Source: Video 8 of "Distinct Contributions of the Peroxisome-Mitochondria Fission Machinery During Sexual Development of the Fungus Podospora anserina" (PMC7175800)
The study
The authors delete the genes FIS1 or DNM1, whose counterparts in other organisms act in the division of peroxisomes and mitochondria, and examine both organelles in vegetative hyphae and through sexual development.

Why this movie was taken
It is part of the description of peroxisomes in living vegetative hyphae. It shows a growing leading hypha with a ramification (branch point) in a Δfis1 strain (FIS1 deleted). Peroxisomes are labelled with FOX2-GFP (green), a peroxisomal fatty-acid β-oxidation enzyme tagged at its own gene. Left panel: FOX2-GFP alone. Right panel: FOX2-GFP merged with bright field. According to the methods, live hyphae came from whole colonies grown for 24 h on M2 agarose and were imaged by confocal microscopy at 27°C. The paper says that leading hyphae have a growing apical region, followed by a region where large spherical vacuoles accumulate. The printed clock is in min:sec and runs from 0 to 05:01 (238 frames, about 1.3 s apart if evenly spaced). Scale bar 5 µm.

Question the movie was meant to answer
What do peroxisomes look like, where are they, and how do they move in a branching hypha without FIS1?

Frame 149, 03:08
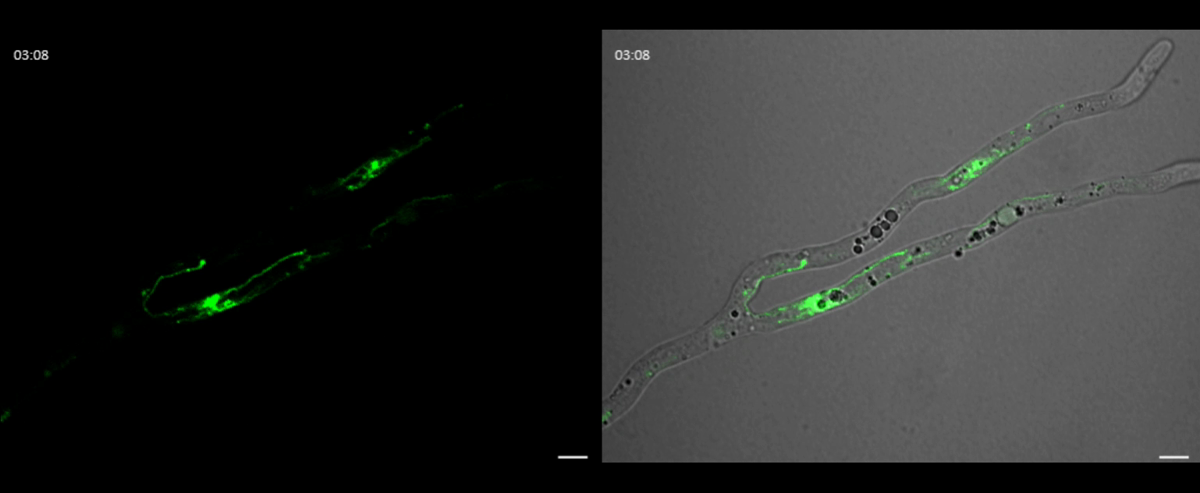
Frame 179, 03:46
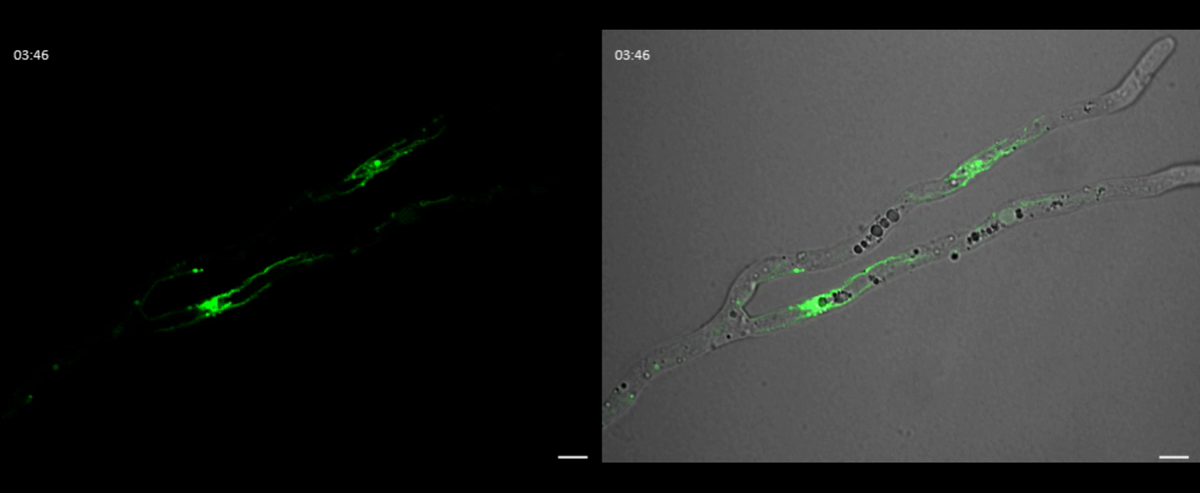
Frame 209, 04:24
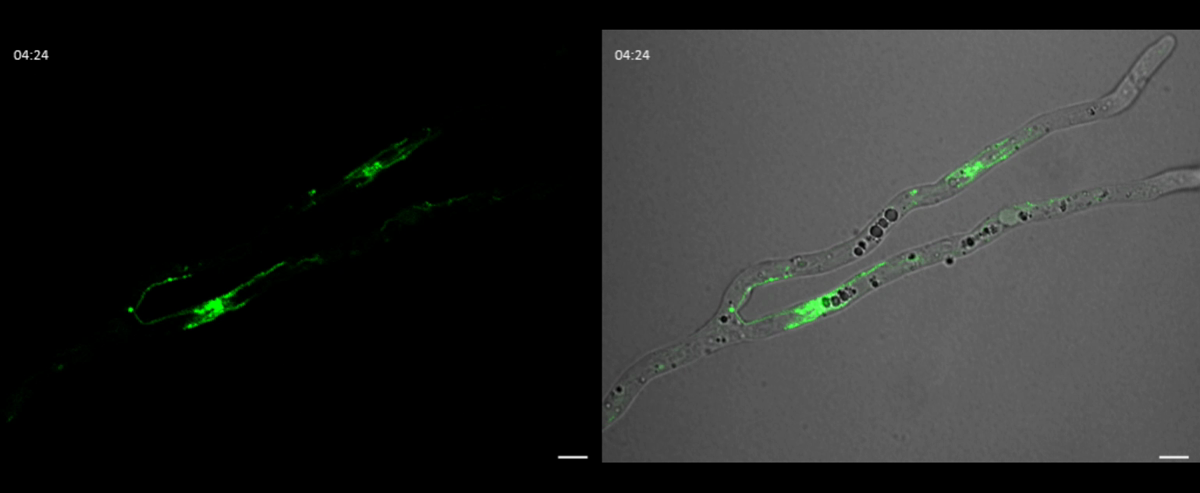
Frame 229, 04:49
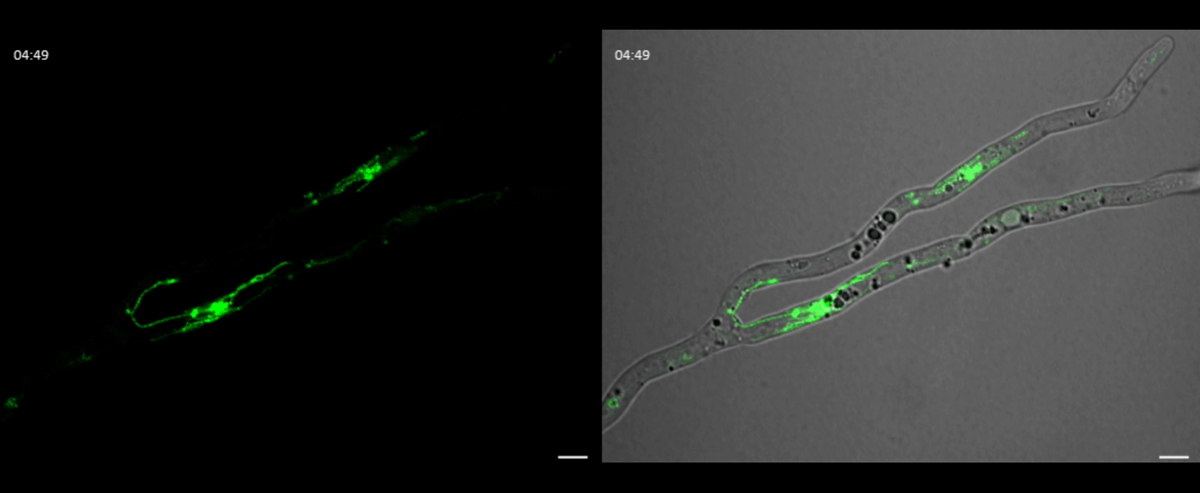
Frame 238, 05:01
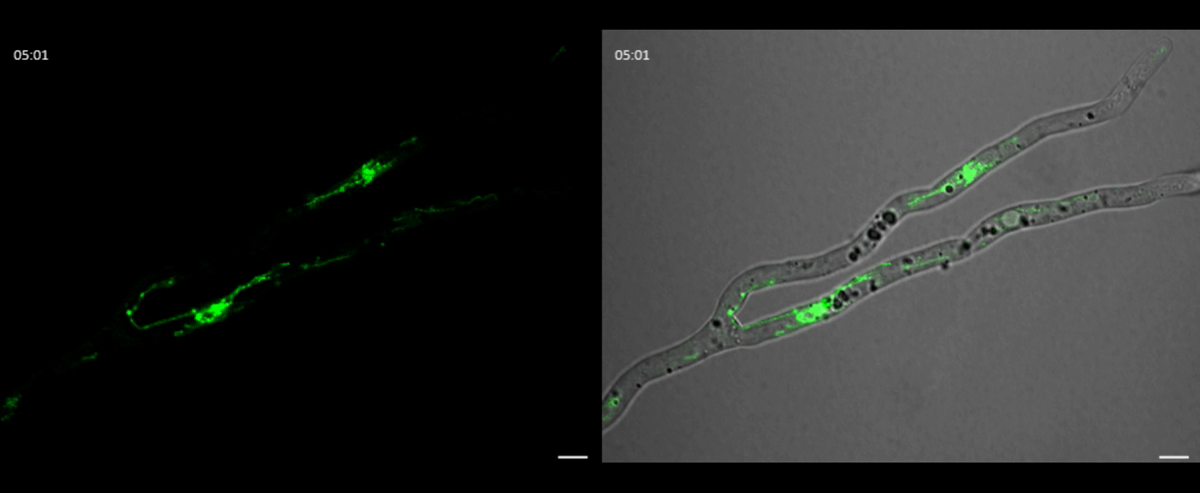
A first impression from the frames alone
A matrix-filled swelling slides along a continuous tubule while the tubule's far end nearly stays put. Seen: until about 03:30 the bulb is the tubule's end. From 03:34 a thin tail shows beyond it. Between about 03:34 and 04:09 the tail's tip changes little while the bulb moves toward the fork, so the tail lengthens from roughly 1 µm to about 3 µm. By 04:25-04:43 this stretch has become a row of small beads. Inference: this is not simple retraction of an end. A bolus of matrix or membrane, or a motor-attached swelling, may travel inside a continuous peroxisome tubule and then disperse into beads. That would redistribute enzyme within an undivided organelle, without fission. Alternatives are a hooked end unfolding, or a separate round peroxisome riding over a thin one.

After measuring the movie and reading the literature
Swelling moves inward on an undivided peroxisome tube
In one peroxisome of a fungus lacking the division gene FIS1, a bright swelling at the end of a long thin tube is passed by a thin new tip, moves back along the tube and flattens out; the authors already describe this kind of bead-and-bulge remodelling in general terms.

Luminal continuity, transfer of content and a motor could not be tested, and the one conservation measure possible did not show conservation. What follows describes a single tubule.

In this Δfis1 branch a thin peroxisome tubule lines the inner wall of the fork and ends, for over a minute, in a bright bulb. The first reader saw the bulb slide toward the fork while the far end stayed still, then break into beads. The core event is real, but its course differs.

The bulb is first held off the wall on a kinked neck. At frames 165-166 a thin tip appears along the wall from the base of that neck. For about 15 s the tip is only a second bright bead. At frames 180-182 bulb and bead slip back together, and a faint thread reaching at least to the old tip fills within about four frames to a 3.5-4 µm tail. From 186 to 202 bulb and tip retreat together at about 0.05 µm/s. Only around 179-186, and partly at 202-212, does the bulb outrun the tip. The steady lengthening against a fixed end is not what happens, and conversion into beads is uncertain because beading flickers from frame to frame.

The bulb then flattens: its share of distal fluorescence falls from 0.61 to 0.35. The tubule stays sharp meanwhile, whereas the same width measure does detect the defocus after frame 232. Distal signal rises as it flattens and the bulb is near saturation, so emptying into the tail is inference. Wall motion is small beside the bulb's 3.8 µm.

Tail brightness matches a single tube at 183-208, but a ratio of 1.49 at 166-168 leaves a fold possible in the first step.

No other movie repeats the strict event (0 of 3). In Movie 7 (Δdnm1) a tip extends past a bulb that stays put, the reverse geometry, and beads form and melt away. Wild type in Movie 3 has no long tubules in the frames viewed; Movie 4 is too crowded.

The authors already report redistributed constrictions, large transient bulges and return to tubes. Supplementary Figure 4A appears to show this same hypha as a still, without the event. Thin protrusions from globular peroxisomes are known in mammals and plants.

My best reading is bulge remodelling with tip extension on one undivided tubule (about 0.6). A travelling bolus in a static tube (about 0.15), a riding peroxisome (about 0.15) and local focus remain. New is only one tracked example.

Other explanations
The likelihoods refer to different steps and overlap.

1. Hook or fold unfolding, first step only (f162-169): about 0.45 for that step. For: kinked neck, bulb off the wall, brightness ratio 1.49. Against: does not explain f181-186, when everything is already in line.

2. Bolus of matrix travelling inside a static tube (first reader): about 0.15. For: f179-186 and f202-212, bulb outruns tip. Against: matched retreat at f186-202, faster tip at f166-179, abrupt tail steps; no conservation shown.

3. Separate round peroxisome riding on a thin one: about 0.15. For: punctate peroxisomes exist in Δfis1. Against: the bulb sits at the tubule's end through f100-164, keeps a visible neck, and ends by flattening along the tubule.

4. Local focus: about 0.15 for the second step. For: tail brightens in place over about 4 frames. Against: global focus and tubule width steady; local z movement cannot be excluded.

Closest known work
PMC7175800 (source; passages opened): nearest. Same organelle and mutants, transient bulges, redistributed constrictions, return to tubules. Left as new: one tracked case in which a terminal bulge becomes internal, with speeds.

PMC5888202 (opened, passages): mammalian cells with peroxisome-targeted MIRO1; thin protrusions grow from large spherical peroxisomes along microtubules and can quickly retract. Differs: no bulge moving along the tube; PEX5-deficient fibroblasts.

PMC4740372 (opened, passages): plant peroxules extend and retract; tubules bead before fission with dynamin-related proteins. Differs: here beads form without FIS1.

PMC4467191 (search abstract only): segmented beads-on-a-string markers in fission-deficient peroxisomes.

PMC13627768 (search abstract only): mitochondrial pearling.

PMC7262603, PMC10215794 (search results only, not opened): MFF deficiency; organelle membrane extensions.

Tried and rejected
- Whole-image registration locked to static background; local wall templates used instead. The straight wall has an aperture ambiguity, and the two wall regions gave different displacements.
- Conservation of fluorescence between bulb and tail: not shown. Raw distal total 7,070 to 12,000; relative to the lower cluster 0.062 to 0.084. The bulb is near saturation.
- Bead counting: flickers 1-5, no trend claimed.
- Frames after about 230 excluded for defocus.
- Bulb position is unreliable after about f212.
- Movie 7 tip tracking is non-monotonic because of contact with a neighbour at f183; its scale bar was not detected, so no µm are given.
- Movie 4 could not be tested for the strict event.
- The first Python call failed on an import.

